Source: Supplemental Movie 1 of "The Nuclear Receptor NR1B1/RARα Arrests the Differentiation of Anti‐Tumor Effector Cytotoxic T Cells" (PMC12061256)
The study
The authors compare CD8 T cells from normal mice (WT), mice lacking RARα in T cells (RARα-KO) and mice over-expressing it in T cells (RARα-TG). They give these cells a chimeric antigen receptor (CAR) against human CD19 and test them on mouse tumour cells carrying hCD19.

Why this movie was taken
It belongs to a set of eight movies of the in vitro killing assay. Tumour cells (B16-hCD19 melanoma or MC38-hCD19 colon carcinoma) were plated, and after 24 h CAR-T cells were added at various ratios with a Caspase-3/7 reagent that marks dying cells. The caption does not say which tumour line, T-cell genotype or ratio this file shows, or whether it is a control without T cells. Single panel: grey is transmitted light; magenta is most likely the software mask for caspase-positive objects (a 150 µm² size threshold was used to exclude dead T cells). IncuCyte, 10× objective, about one frame per hour, clock 0 to 2 days. Field 1.75 × 1.29 mm; scale bar 400 µm.

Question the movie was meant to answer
How do the number of tumour cells and the number of caspase-positive cells change over time in this well?

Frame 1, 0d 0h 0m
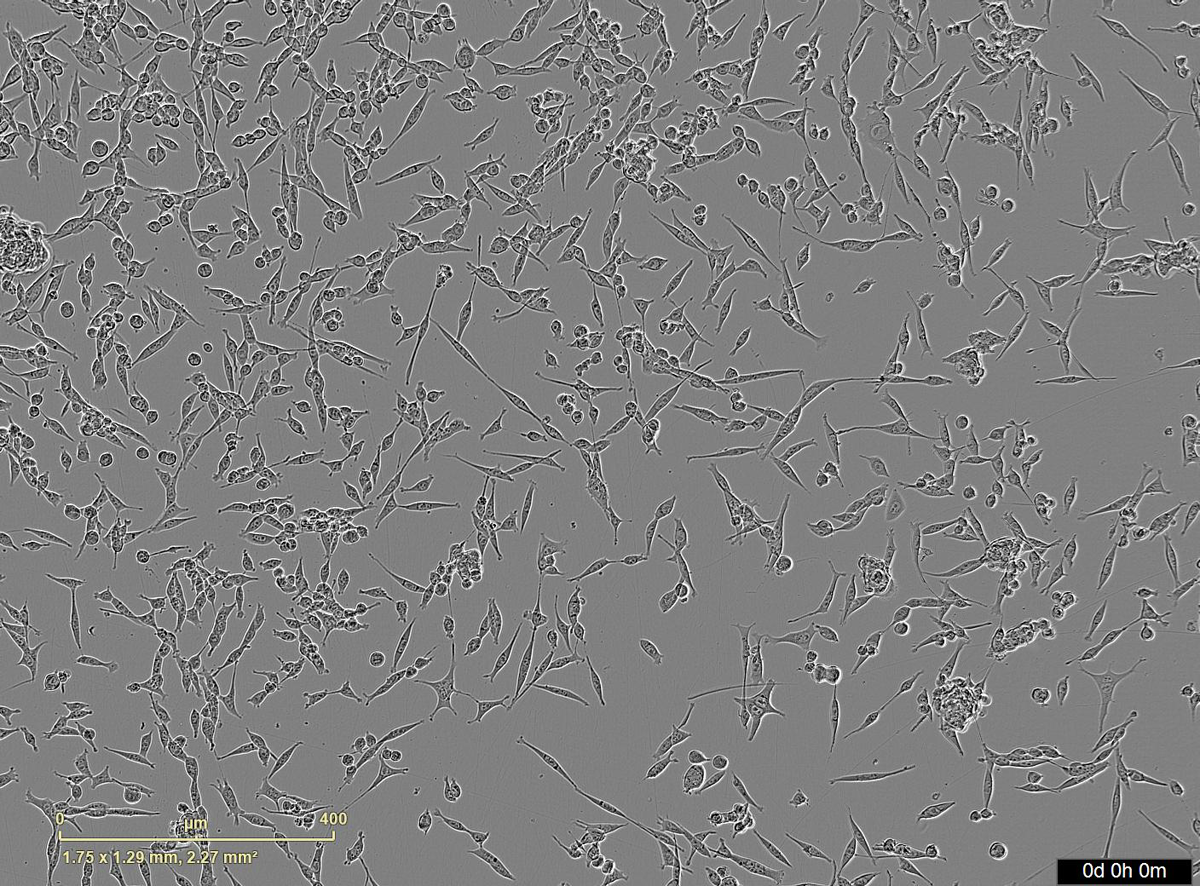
The adherent cells are mouse tumour cells carrying human CD19, the antigen that CAR-T cells in this assay recognise. CAR binding normally triggers a T cell to form a synapse and release perforin and granzymes. The granzymes then activate caspase-3/7 in the target, the reagent is cleaved, and the dying cell is marked. The assay therefore sets tumour division against T-cell killing, and the wider study asks how RARα shifts that balance.

At the start, the tumour population looks healthy and well attached after its day of growth. Most cells are spindle-shaped or branched, with long processes reaching neighbours, and much of the dish is still free for growth. This form suits B16 melanoma, though it doesn't exclude MC38. Scattered round, bright-edged cells, many about 20 µm across, are too large for typical T cells and are probably tumour cells in mitosis or only loosely attached. The compact, granular clumps are probably tumour aggregates, possibly with dead cells in them; transmitted light can't settle this.

No caspase-positive object is marked, but this zero is probably not a measurement of caspase activity. In the sister wells that receive T cells, the first image also lacks both T cells and marked objects, so it was probably taken before T cells and reagent went in. Steady tumour expansion with little caspase signal from here on would suggest weak or absent killing.

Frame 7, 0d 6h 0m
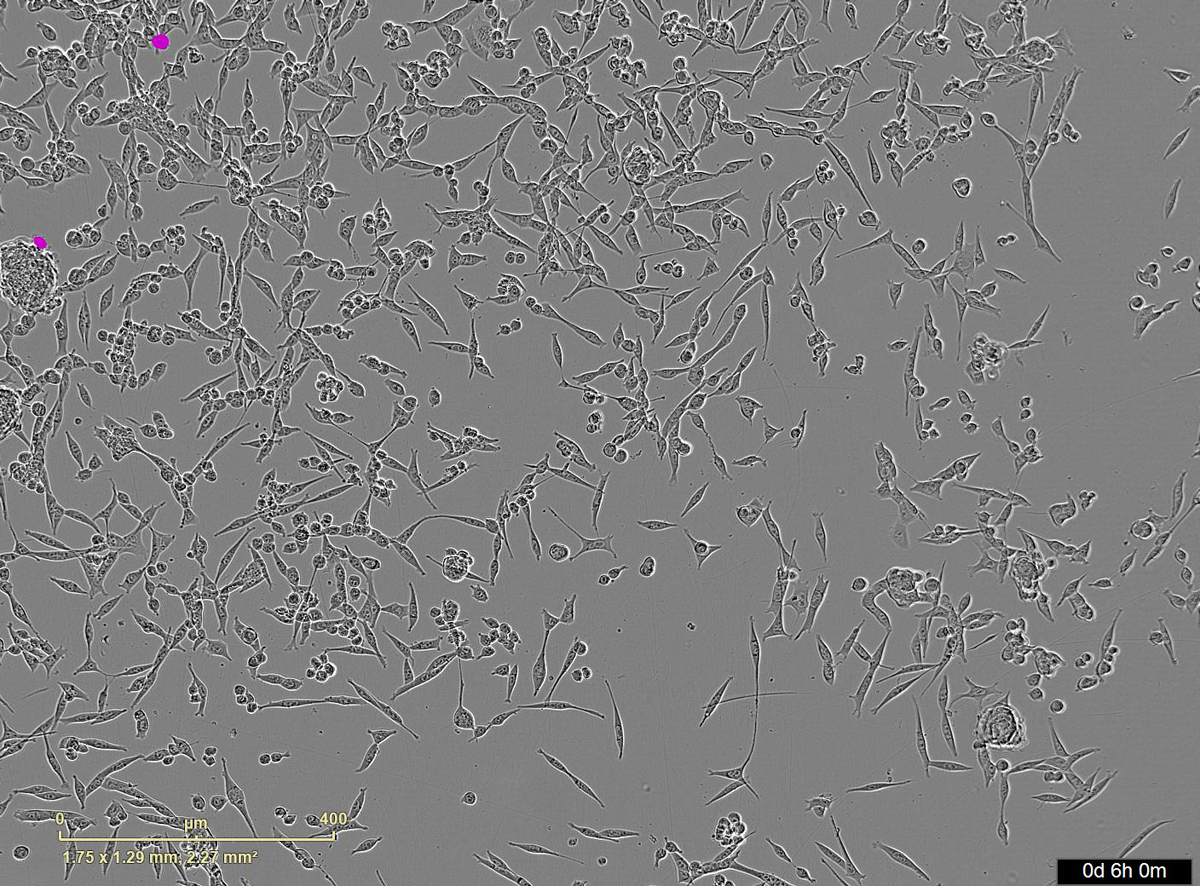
The tumour cells round up and then respread, a recoverable loss of adhesion rather than a wave of killing. Within the first hour many pull in their processes, especially where they are densest, and the sparser side loses cells. From about 3 h the survivors elongate and reconnect, and by 6 h the network is largely rebuilt on the dense side and still incomplete on the sparse side. Such respreading needs working integrin adhesions and actomyosin, which cells undergoing apoptosis rarely recover. Handling between the first two images, when the field also jumps by about 45 µm, probably caused this through shear and cooling as medium or reagent was added, which would also explain the lost cells.

No T cells arrive. In sister wells of similar tumour cells, thousands of small round bodies about 10 µm across carpet the field at this same step, whereas here the dish between tumour cells stays bare. This is therefore probably the T-cell-free control, although a very sparse addition can't be strictly excluded.

Caspase-positive objects number about five at 1 h, then only one to three through 6 h, with one persisting beside the large aggregate. With no visible effectors, this is best read as background death.

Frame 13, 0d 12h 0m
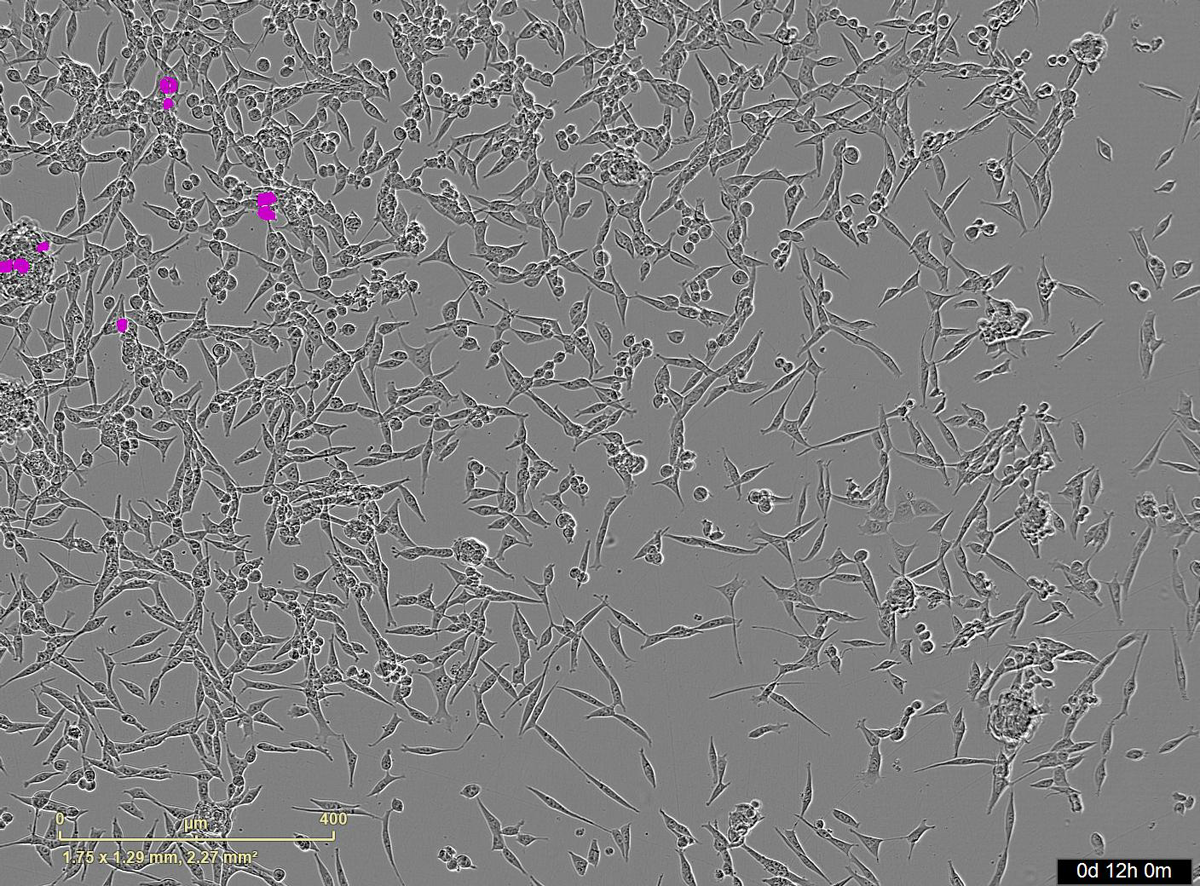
The tumour population has moved from recovery to expansion, and its growth far outpaces marked death. Spindle cells fill many gaps and tighten their network, most strongly where they were already crowded, while the sparse side gains less. Continued respreading covers some of this ground, but the more numerous cell bodies point to division, with paired round cells probably in or just past mitosis. Migration may also add cells.

Caspase-3/7 activity rises only slightly, from two marked objects to four at 7 h and then five to seven. Much of it is inside the large aggregate, where the marked area peaks around 9–10 h and then shrinks. Aggregated cells lack normal attachment to the dish, so anoikis or trapped dying cells could explain this. Some objects persist for hours, so successive counts are not all new deaths. Neighbouring tumour cells stay spread, and death does not propagate outward. The dish between cells still holds no small round T cells, so these look like background deaths in a growing tumour culture.

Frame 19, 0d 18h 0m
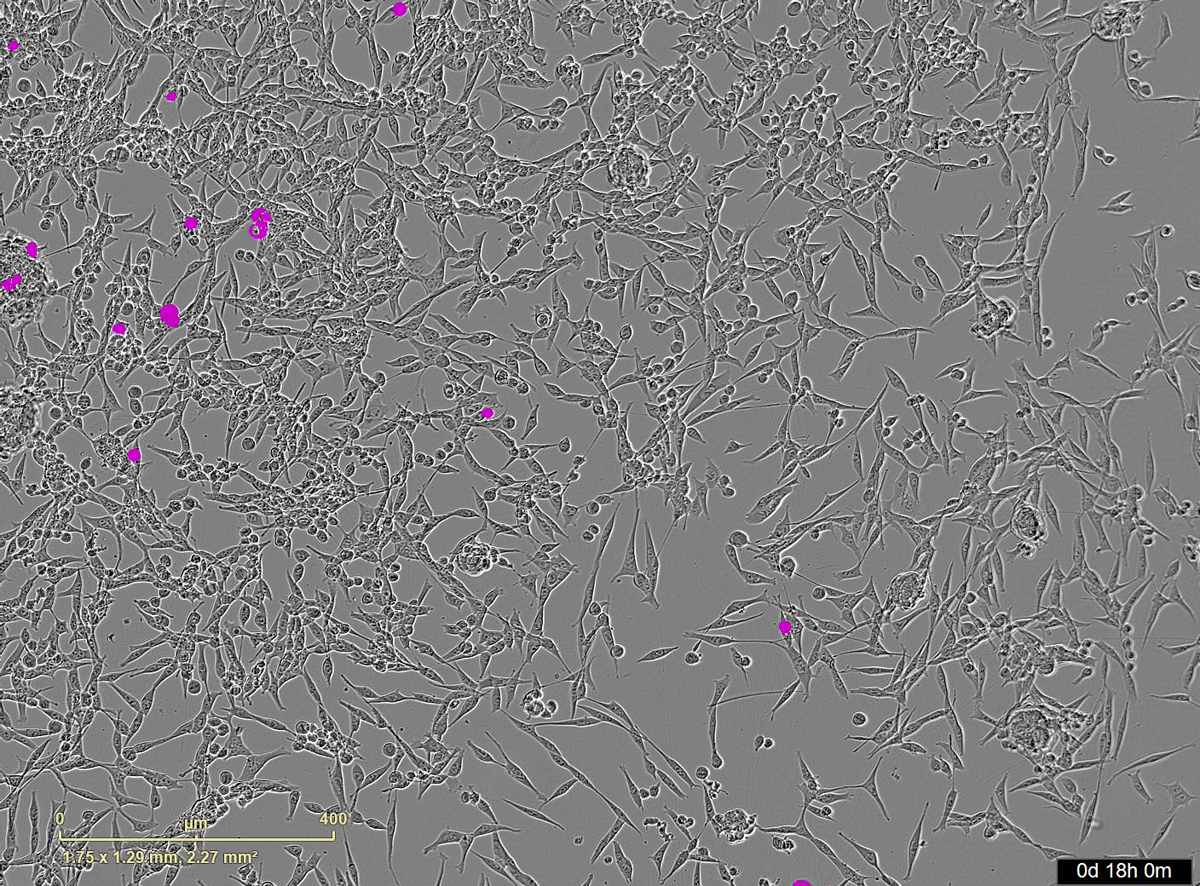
The tumour cells are still in net expansion, and caspase-positive death is rising beneath it without slowing it visibly. Spindle cells crowd into overlapping strands on the dense side, and the sparse side now fills clearly too. Many round cells about 20 µm across, often paired, fit continuing division, while migration probably helps to close gaps.

Marked objects stay at about five to seven until 15 h, then climb to roughly 13 by 18 h, several of them new in the last hour. The increase lies outside the large aggregate, mostly as isolated cells in the dense region with a few farther away, so trapped aggregate cells no longer explain most of the signal. More cells dying at a background rate as the population grows, or early crowding stress, could produce this pattern. Long-lived corpses also inflate the count.

Neighbours of marked cells mostly remain spread, and no T cells are visible among them. Tumour-intrinsic death is still too sparse to offset growth.

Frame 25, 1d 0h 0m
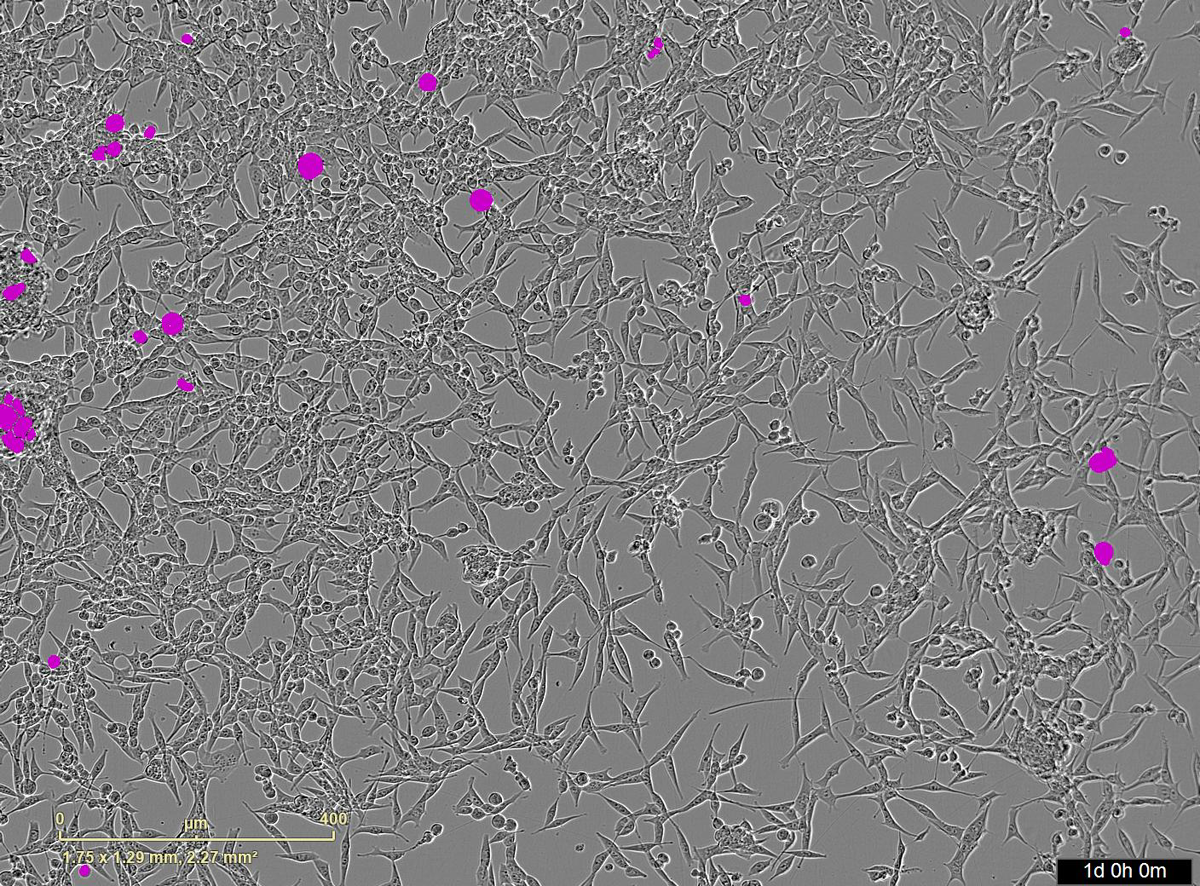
The tumour cells keep outgrowing their losses: the dense network is close to confluent and cells now enter much of the remaining space on the sparse side. Many formerly rounded cells in the crowded region appear flatter and more elongated, probably daughters respreading after division.

Caspase-3/7-positive objects rise only from about 13 to 20, mostly after 21 h, but deaths turn over beneath that count. Some marked cells fade within hours, while others stay marked throughout. The strongest local event is in a second aggregate, just below the first: caspase activity appears there at 20 h, spreads through much of it by 23 h, then levels off. One merged object there hides many dying cells, so counts underestimate this death. Poor attachment, or limited oxygen and nutrients inside the clump, could cause it.

A small group of neighbours is also marked at 23 h, which could be several cells sharing a stress or fragments of one dying cell. Surrounding tumour cells remain spread and no clearing forms, so death without visible T cells still leaves growth almost unopposed.

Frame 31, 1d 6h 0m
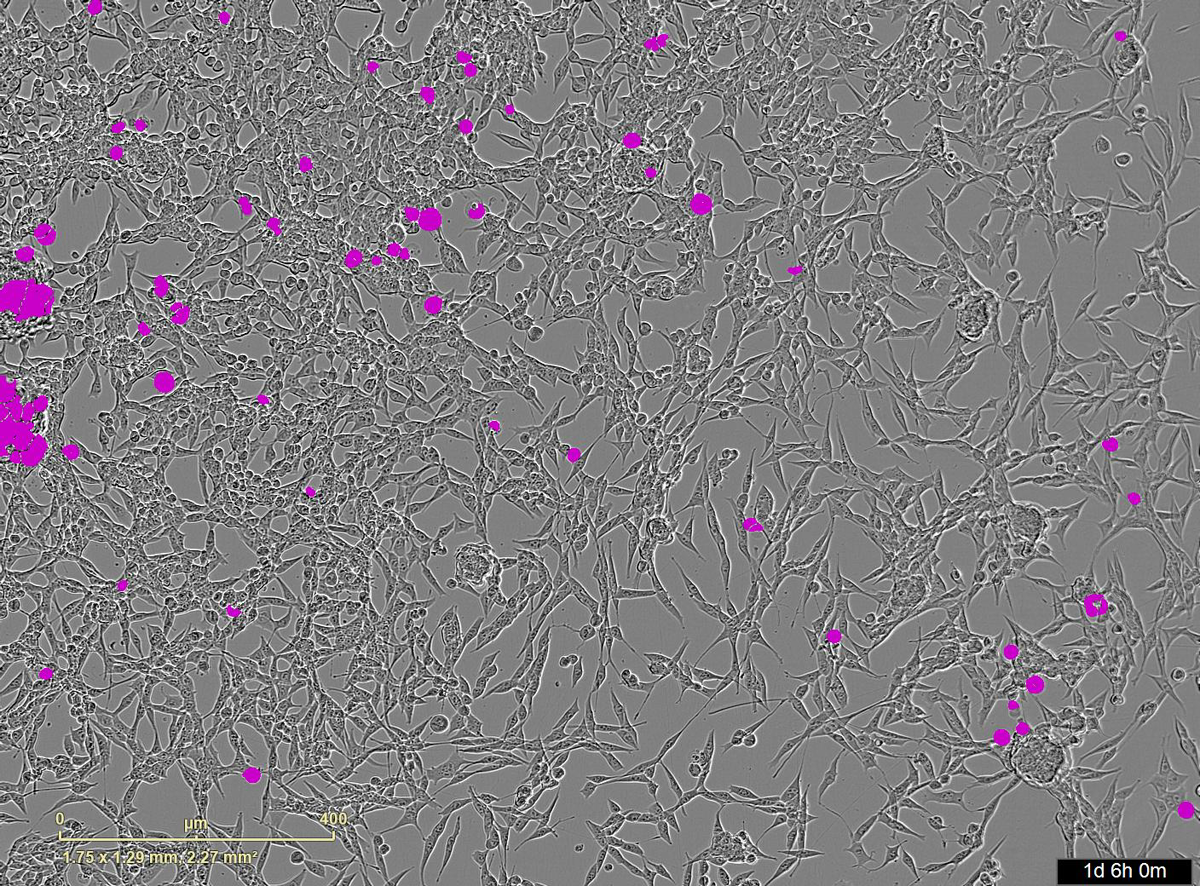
Death is now accelerating across the tumour population, and net growth is less obvious than before. Caspase-3/7-positive objects rise from about 20 to roughly 50, with a marked step between 26 and 27 h, even though some fade within hours, probably as dead cells lyse and lose dye. Most new deaths are scattered through the crowded region, so individual cells are being triggered in many places.

The upper large aggregate becomes strongly positive by 28 h while activity spreads further through the second. Another clump, on the sparser side, has compacted into a near-sphere, probably by cell-cell adhesion and contraction. It stays largely unmarked, but five deaths accumulate beside it from 27 h, so compaction alone does not activate caspases.

Spindle cells still extend into the sparse side, but the crowded network has rounder gaps, from loss or contraction into strands. Death rises as the culture nears confluence, with still no T cells between the tumour cells. Crowding, falling nutrients or acidifying medium are therefore more likely causes than delayed killing, although nothing here measures them.

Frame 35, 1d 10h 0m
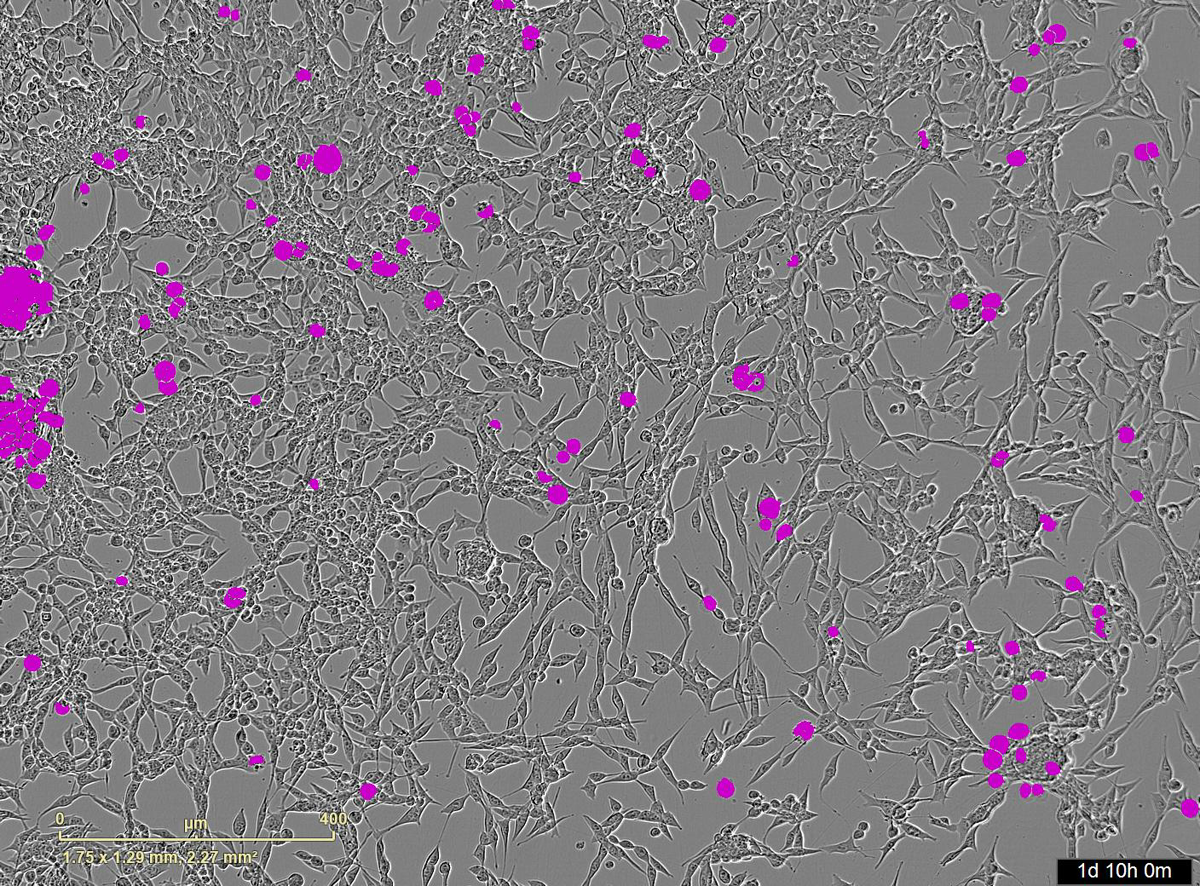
Caspase-dependent death is now spreading across the whole tumour population, with marked objects rising from about 50 to about 90 in four hours. The sparse side changes most: its marked objects more than double, from under 20 to about 40, so local crowding alone no longer explains the pattern.

Many deaths arise in small groups. New groups appear between spindle cells by 32 h and gain members by 33 h, while a small aggregate on the sparse side becomes positive at 32 h. The compacted sphere I called largely unmarked now has dying cells on and around its rim, and its outline is loosening. Such foci could be neighbours sharing a local stress or responding to a dying cell, and fragmentation of one apoptotic cell could produce some of them. Exhausted or acidified medium, shared by the whole well, would suit the spread to both sides.

Several corpses stay marked throughout, so part of the rise is accumulation. Most tumour cells remain spread, but open spaces no longer fill appreciably, suggesting that death is beginning to offset division. No T cells are visible, so this wave is better read as the tumour culture's own death.

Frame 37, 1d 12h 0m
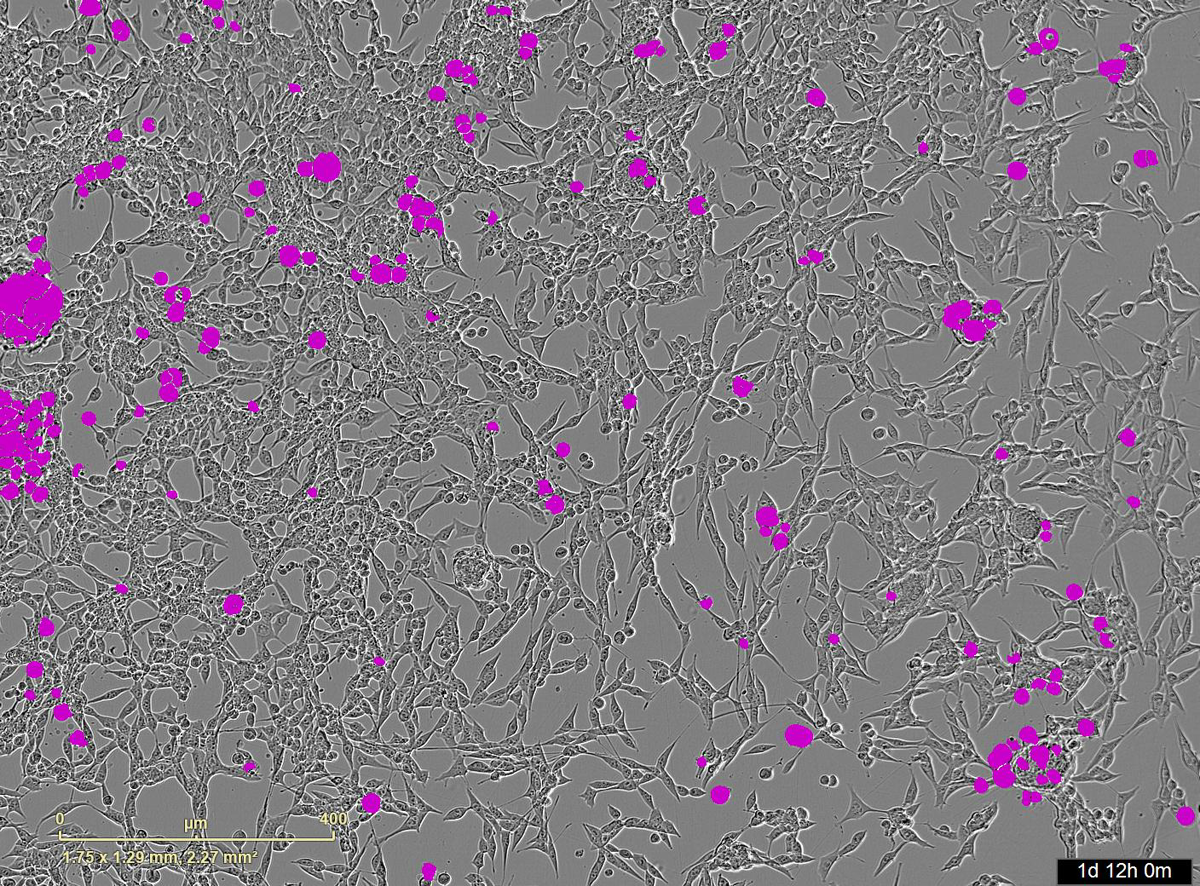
Caspase-dependent death keeps spreading at least as fast as in the preceding hours, with marked objects rising from about 90 to about 113 in two hours. New deaths join the crowded region, including a pair that appears between intact spindle cells by 36 h. Other marked cells shrink or fade, probably as they lyse and lose dye, so the count if anything understates the deaths.

The clearest advance is in the aggregates. Activity that had been mainly on the rim of the compacted sphere now extends over much of its body, while two smaller clumps on the sparse side gain several positive cells. Other compact clumps in mid-field remain unmarked, so poor attachment alone is not enough to trigger death. Differences in clump age, size or internal oxygen and nutrient supply could explain this selectivity.

Most spindle cells remain attached, and cover barely changes. Division and loss now seem close to balance, with no clear tumour collapse and no T cells visible.

